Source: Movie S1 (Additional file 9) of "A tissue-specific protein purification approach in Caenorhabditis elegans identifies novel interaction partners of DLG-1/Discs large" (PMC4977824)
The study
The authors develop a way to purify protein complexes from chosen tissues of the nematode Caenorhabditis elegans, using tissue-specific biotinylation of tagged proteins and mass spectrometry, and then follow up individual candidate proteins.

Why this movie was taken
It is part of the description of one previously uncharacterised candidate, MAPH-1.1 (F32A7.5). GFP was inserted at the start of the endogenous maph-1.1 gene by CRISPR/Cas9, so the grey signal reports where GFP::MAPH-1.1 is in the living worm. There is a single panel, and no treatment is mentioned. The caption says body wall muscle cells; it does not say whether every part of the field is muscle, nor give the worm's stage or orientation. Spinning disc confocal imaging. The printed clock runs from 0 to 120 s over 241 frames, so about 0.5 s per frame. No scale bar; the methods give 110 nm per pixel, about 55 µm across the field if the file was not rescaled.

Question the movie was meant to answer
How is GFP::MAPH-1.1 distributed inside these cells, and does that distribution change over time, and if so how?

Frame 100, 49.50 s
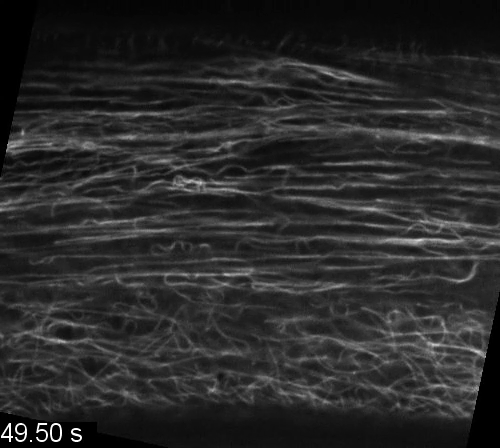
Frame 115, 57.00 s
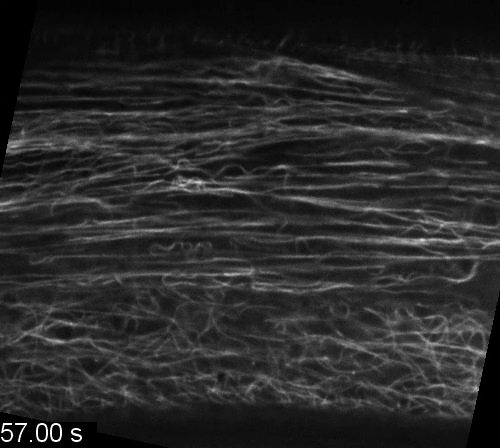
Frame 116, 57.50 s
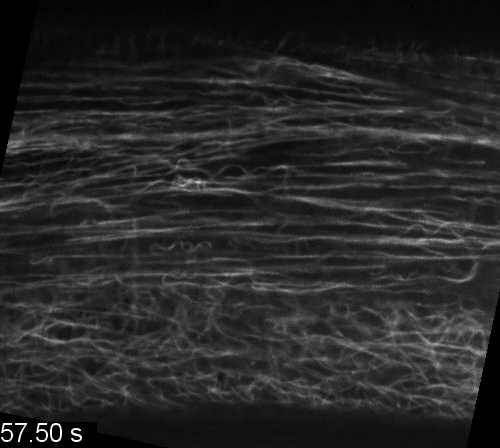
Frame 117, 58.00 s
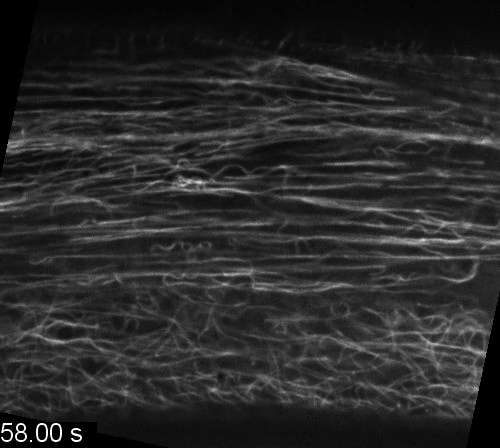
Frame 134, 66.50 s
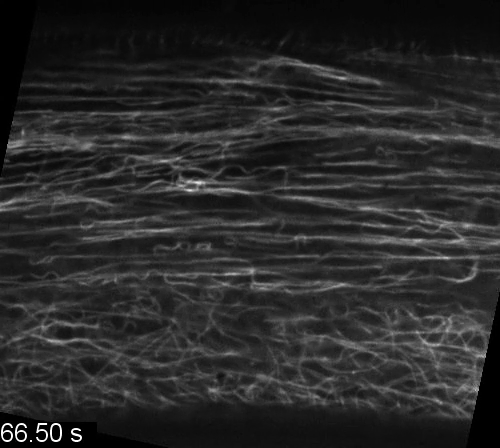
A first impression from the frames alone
Slow net consolidation: the tapered bundle extends back to the tangle and straightens while loose strands around it disappear. Seen: early on, the oblique bundle starts well short of the bright tangle and the area above the tangle is a loose mesh. From about 60-75 s it is longer and more continuous, and from about 96 s one nearly straight bundle spans from the tangle to the hook-side knot, beside fewer, longer strands. My notes stressed that thick bundles persist while single filaments turn over, and missed this directional change on the minute scale. Inference: sliding or capture into existing overlaps coarsens the array, perhaps with a bundling protein. Selective survival of bundled filaments, slow focal drift, or a reaction to immobilisation and light could look alike.

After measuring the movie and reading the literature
One filament bundle joins up; the array doesn't
In one worm muscle, a slanted bundle of probable microtubules extends and joins a nearby tangle over about 90 seconds while loose strands beside it thin out, but across the field about as much structure is lost as gained, so the array as a whole shows no measurable consolidation.

The reader noticed that a slanted bundle begins short of a bright tangle and ends as a line joining it, while the mesh above the tangle thins. Two of the three parts hold. The junction stays dim until about frame 150 and is bridged from about frame 166-177, 83-88 s, after a stepwise advance of about 3.7 um; at the strictest threshold the bridge stays intermittent. The mesh falls from about 10 to 6 ridge segments with higher contrast; of 11 other muscle windows only one changes the same way, weakly. The third part, straightening, is not confirmed: retraced at each time, the bundle's deviation from a straight line shows no trend. Registration and sharpness are stable.

The wider interpretation, slow consolidation of the array, is not supported. A route chosen because it looks good at the end will appear to have improved, so I traced structure from both ends of the movie. Early structure loses about 20% of its ridge strength and late structure gains about 18%, almost mirror images. None of six whole-muscle measures coarsens, and 0 of 5 other movies shows net consolidation, although they show other tissues. One result leans the other way: gains as large as this one outnumber equal losses, 27 to 12 per 300 routes each. The routes overlap and the overall distributions do not differ, so a weak local bias is possible but not shown.

Within the bundle, five fitted retraction fronts run away from the tangle, four of five at 0.72-0.96 um/s and one at 0.59; the authors measured muscle shrinkage at 0.85 +/- 0.14 um/s. Other fronts run the opposite way. Bright landmarks and the Y-shaped junction stay in place, which argues against wholesale sliding, though the label exchanges in seconds. The simplest account is individual filaments growing and shrinking along persistent routes, with one gap bridged at an existing junction. That they are microtubules, and that slow edges are growth, is inferred; no tubulin or plus-end marker, z-stack or second muscle is available.

The source paper reports dynamics and shrinkage only; Fig. 7 and Fig. S6 do not plot bundle extension or mesh density. A later study with the same marker states that new microtubules largely grow along existing bundles in worm epidermis, and mouse muscle behaves alike. What remains new is one described instance in worm muscle.

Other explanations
1) Selective survival of bundled filaments, giving local coarsening. About 13% as main cause. For: mesh thins; large gains outnumber large losses. Against: no field-wide coarsening; the bundle itself hosts repeated shrinkage. Deciding test not run: lifetimes of single versus bundled filaments, which cannot be separated at this resolution. 
2) Sliding, capture or zippering by a bundling protein. About 6%. For: concentration index +10%, also an increase in peaks then a decrease. Against: bright landmarks stay fixed in the kymograph, the junction does not move, no straightening trend in the bundle. Caveat: MAPH-1.1 exchanges with a 6 s half-time, so bright spots are not firm lattice marks. 
3) Very local focal change. About 4%. Against: stable registration and fine detail, sharp neighbours. Not excluded without a z-stack. 
4) Reaction to light or immobilisation. About 2%, untestable here; no general trend supports it.

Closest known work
Nearest opened: PMC7755398 (passages), same GFP::MAPH-1.1 marker plus EBP-2 in C. elegans epidermis; the Video 3 legend says 'New microtubules largely grow along existing bundles'. Same organism, marker and probable mechanism. Differs: epidermis, and the passages read do not describe a gap being bridged. What is left as new is one described instance in muscle. 
PMC6759837 (passages opened): mouse muscle; dynamic microtubules grow along stable ones, grid stable over time; GFP-tubulin shows new tracks and shrinkage. Cites Oddoux 2013 (not opened). 
PMC3578873 (passages opened; abstract): MAP65 limits bundle depolymerization and lengthens elongation phases in vitro; bears on rivals 1 and 2. 
PMC4977824 (source, opened). 
PMC4608005 (abstract only). The uterine-muscle study the paper cites as ref. 52 was not found by search.

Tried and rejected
Drift, defocus, bleaching, duplicate frames as cause. Whole-field consolidation (not found; the same measures do register the visible mesh change, so they can detect one). Lateral scatter and width along the late path, which appeared to show narrowing, set aside as biased because the path was chosen late; unbiased retracing shows no trend in bundle deviation. Automatic line fits for shrink speed gave 0.16-0.28 um/s in 3 of 6 windows by locking onto stationary steps, and 0.77-0.99 in the other 3; replaced by fits between endpoints picked by eye. First reading of S5 was spoiled by its late jump and repeated on frames 1-100.

